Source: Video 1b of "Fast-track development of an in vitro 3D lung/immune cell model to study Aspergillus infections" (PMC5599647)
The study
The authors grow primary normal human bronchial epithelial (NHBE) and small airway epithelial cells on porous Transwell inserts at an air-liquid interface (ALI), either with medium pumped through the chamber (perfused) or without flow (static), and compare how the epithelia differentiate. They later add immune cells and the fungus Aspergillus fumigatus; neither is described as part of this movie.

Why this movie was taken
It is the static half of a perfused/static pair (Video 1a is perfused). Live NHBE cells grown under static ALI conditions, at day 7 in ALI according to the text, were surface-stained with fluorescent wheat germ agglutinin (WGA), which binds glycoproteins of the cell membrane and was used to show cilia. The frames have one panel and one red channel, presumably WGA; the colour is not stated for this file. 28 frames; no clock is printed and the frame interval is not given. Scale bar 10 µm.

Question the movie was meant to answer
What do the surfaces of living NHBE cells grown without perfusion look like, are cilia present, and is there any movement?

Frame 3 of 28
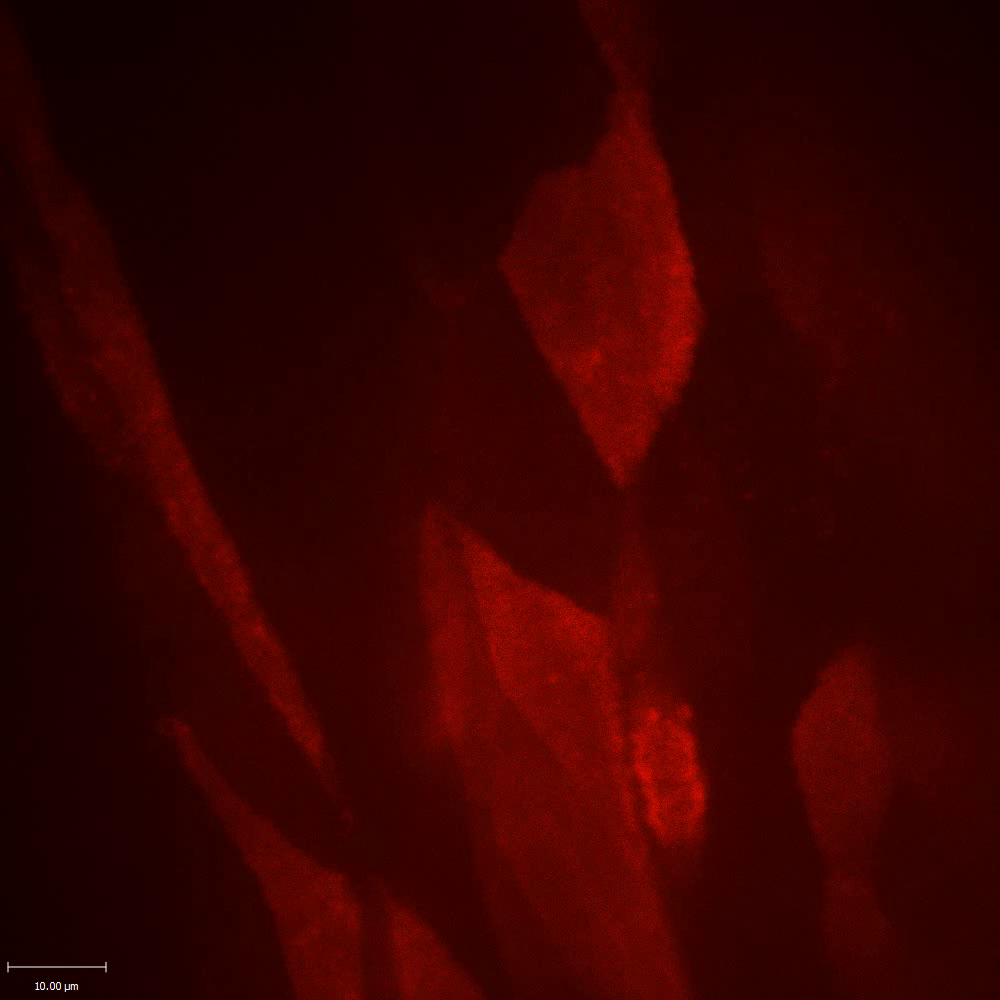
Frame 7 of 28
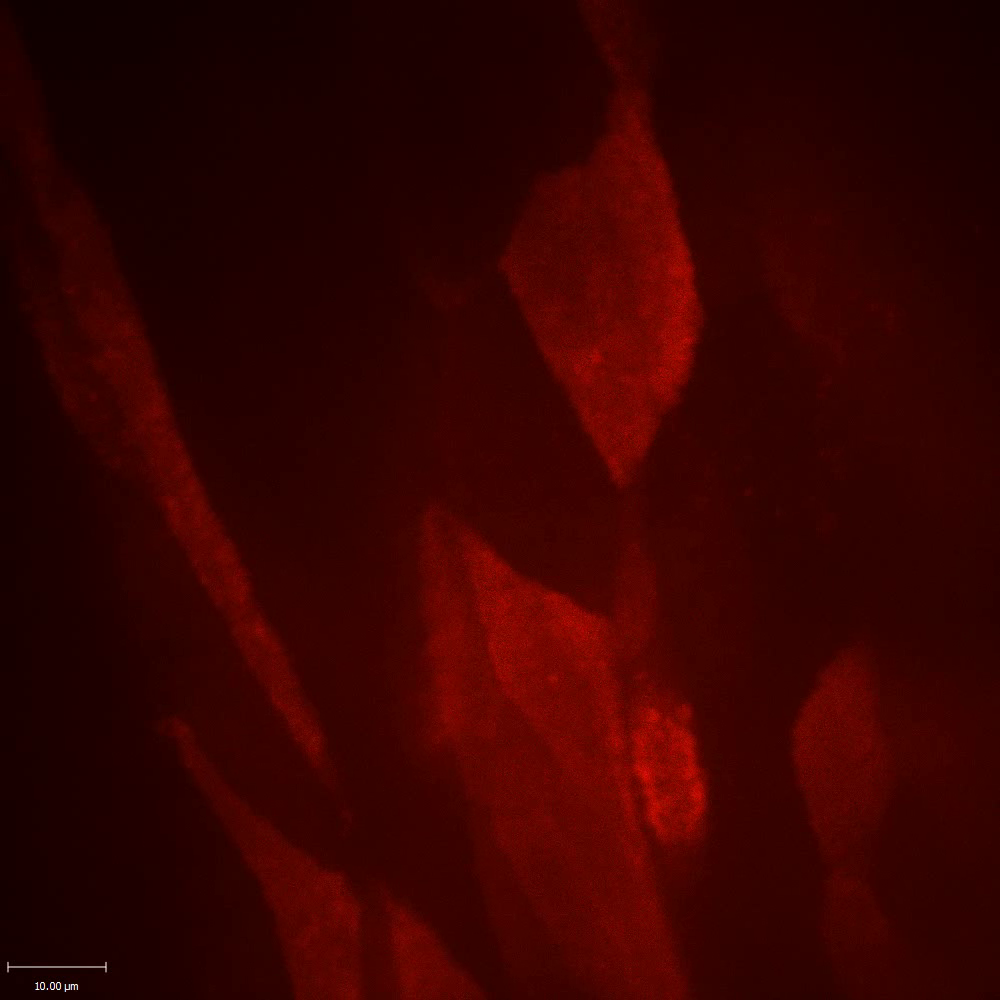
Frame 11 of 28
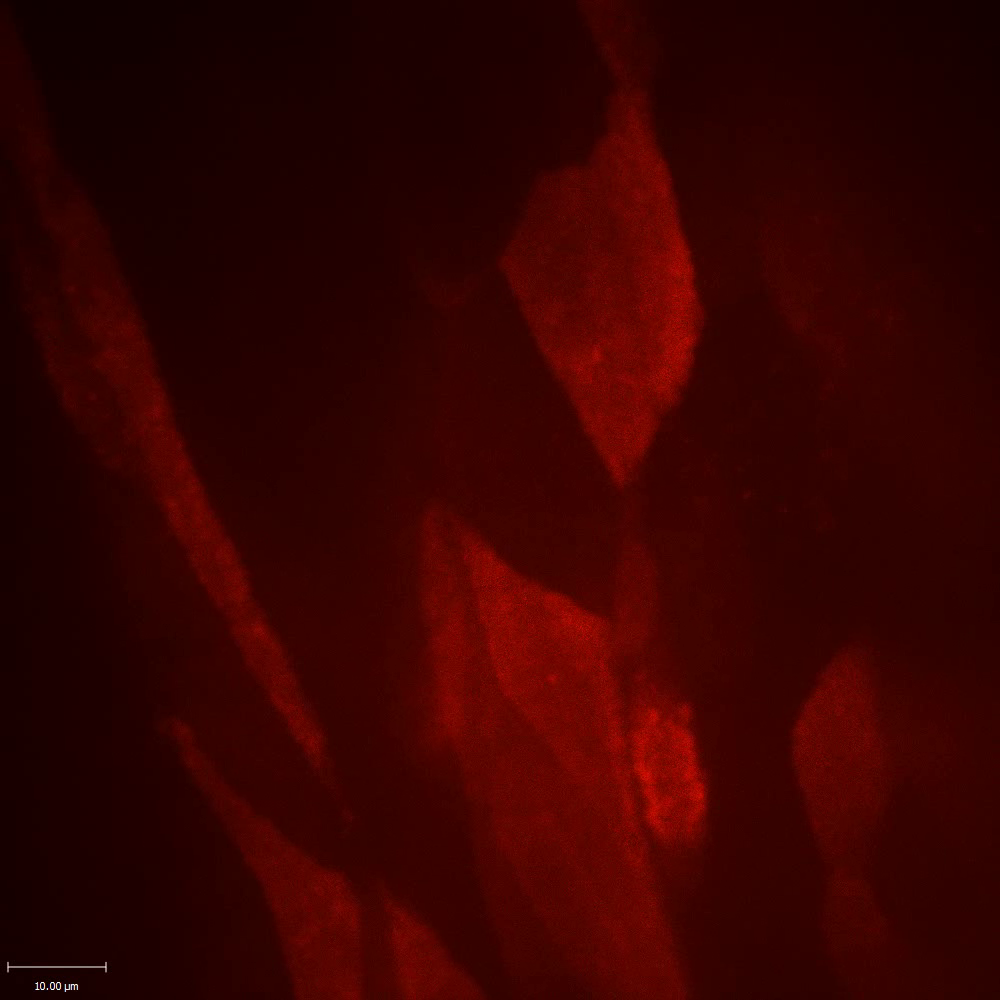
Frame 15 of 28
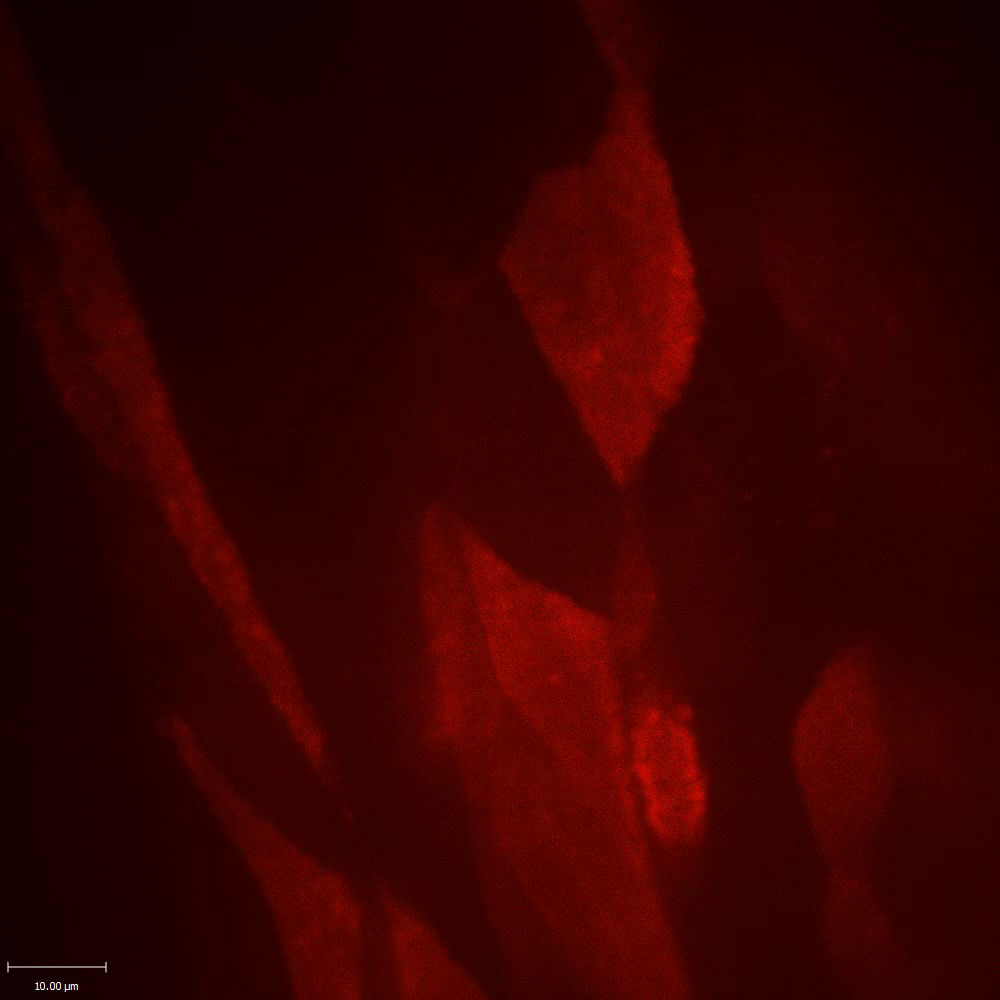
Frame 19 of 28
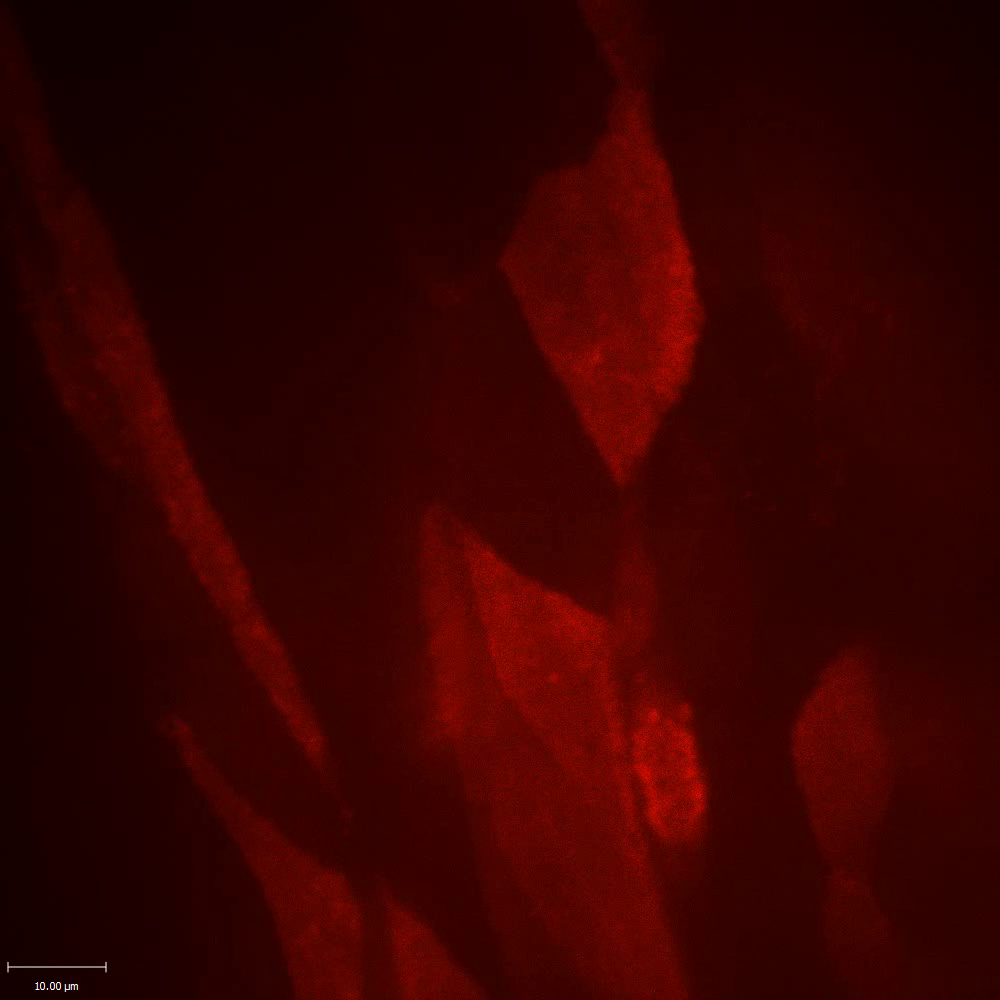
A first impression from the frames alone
A dot on the faint narrow surface recurs every third frame without visible phase slip. Seen in frames: a dot about 1 µm wide is plain on this margin in frames 3 and 6. The frame-by-frame notes record it again at 9, 12, 15, 18, 21, 24 and 27, although the later returns are faint in the contact sheets. Established: a beating cilium sampled too slowly shows an aliased rhythm, and airway ciliary beat frequency normally varies from stroke to stroke. Inference: nine returns on an exact three-frame count would need either an unusually steady beat or an apparent frequency that happens to fall very near one third of the frame rate. An exact integer period also raises a non-biological possibility: the clip may repeat a short source sequence, or compression may refresh detail on a fixed frame cycle. The static neighbours argue against whole-field flicker but do not exclude local compression effects on dim moving detail. The claim of cilia in the static culture rests largely on this rhythm, so this is the most important thing to check.

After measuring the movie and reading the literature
Three-frame flicker fits beating cilia, not an artefact
A dot that lights up every third frame on a faint airway cell is real local motion, best explained by a small patch of beating cilia whose apparent rhythm happens to fall very close to one third of the frame rate.

First, the limits. The file has no clock, only a compressed copy was available, and no cilium is resolved, so the rate in Hz, the suspected undersampling and the identity of the moving structure cannot be proved. The claim concerns one dot on one surface, with a second moving surface in the same movie.

The observation holds. At the margin of the faint narrow surface the dot is bright at frames 3, 6, 9 and so on to 27, nine returns of nine, and its period-three signal is the strongest in the field. None of 4,000 static sites of similar brightness peaks on the same frame in all nine cycles.

The file does not explain it. Frames three apart are not alike across the image, although they are alike within this surface. Compression refreshes the whole image every twelve frames, and global brightness barely follows period three.

The signal behaves as motion. It covers much of the narrow surface, with adjacent spots peaking at different times. Ten rhythmic regions exceed every one of twelve frame-shuffled controls, and all ten lie on this surface or on a second faint strip. That strip moves at about 0.344 per frame below and 0.50 above, where neighbouring lobes alternate. In the perfused movie five patches pass the same test, at 0.27 to 0.47 per frame, one of them at a third. Different rates within a movie argue against one acquisition cycle. Against this, a third and a half are both whole-frame periods, and the 0.344 rate differs from the dot's by under three standard errors; hence some doubt remains.

The dot fits 0.3325 +/- 0.0033 per frame with no measurable slip, as the first reader said. Its phase nevertheless scatters by 26 degrees per cycle, more than the 10 degrees of a perfect rhythm added to static areas. Whether beating or compression causes that excess is untested. Simulation allows ordinary irregularity: up to about 10% per beat if one beat passes per three frames, about 5-7% if four or five do. The nearness to one third is, I infer, chance.

The source paper already states that static cells show single spots of cilia with relatively slow beating. The nearest independent paper labels human tracheal cilia with WGA and records about 12 Hz at 125 frames per second. Such a beat could look slow if undersampled, so 'slow' cannot be verified here. Figure 1 and the supplementary images add no rate. What remains is a check: the suspected repeat artefact is rejected, and ordinary ciliary beating is the best explanation.

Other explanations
1. Repeated source frames: excluded by lag correlations. 2. Compression refresh: about 3%; it runs every 12 frames over the whole image, whereas the rhythm is local and absent at 4,000 matched sites. Those sites are static: a codec effect restricted to dim moving detail was not tested by re-encoding, though it would itself need motion. 3. Lamp, camera or stage cycle: about 2%; global period-3 and odd-even amplitudes are 0.02 and 0.04 grey levels, against a spread of about 2 in the patches, but the exact 0.50 rate keeps this open. 4. Non-ciliary motion, e.g. debris or membrane driven by cilia elsewhere: about 5%. 5. An exceptionally exact biological clock: not needed. In simulation, per-beat period scatter of up to about 10% fits if one beat passes per three frames (30% of runs at 10%, 7% at 15%), and up to about 5-7% if four or five pass (23-32% at 5%, 6-10% at 7%).

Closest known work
Nearest: PMC5599647 (opened), the source: reports slow beating at single spots in this movie; the rhythm, its phase map and its alias ambiguity are not given. PMC7468155 (opened, passages): fluorescent WGA shows beating cilia in 13 of 13 human tracheal samples at 125 frames per second, about 12 Hz, and WGA lowers mouse beat frequency by about 15%; same label and motion, adequate sampling, tissue instead of young culture. PMC10394421 (opened, passages): video mapping of beat frequency in airway cultures, variable between samples; no aliasing statement found. PMC8469815 (opened, passages): about 11 Hz (non-COPD) and 8 Hz (COPD) in cells from bronchial brushes; my first draft wrongly called these ALI values. Left as new: only measurements on this file and rejection of the suspected frame-repeat artefact, no new biology.

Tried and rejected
Rejected as causes: frame repetition, 12-frame refresh, global flicker. Positive control: added rhythms of 0.30-0.36 recovered within about 0.001. Measurements against my reading: (a) the patch-wide phase track implied 0.380 for the dot's surface, disagreeing with its spectral peak; low-amplitude frames probably unwrapped wrongly, so I do not use it. (b) That surface's first half peaks at 0.306, second half at 0.332, so steadiness is shown for the dot only. (c) Exact 0.50 in the second strip. (d) Many small rhythmic specks in Video 1a, and its 0.50 speck (83 px), are no larger than shuffled controls (max 194 px), so only 5 patches are kept. (e) The excess phase scatter is not proven biological: the added test rhythm was sinusoidal and never compressed, so compression or beat shape may account for it. (f) Whole second strip peaks at 0.50, not near 1/3, over the full movie.

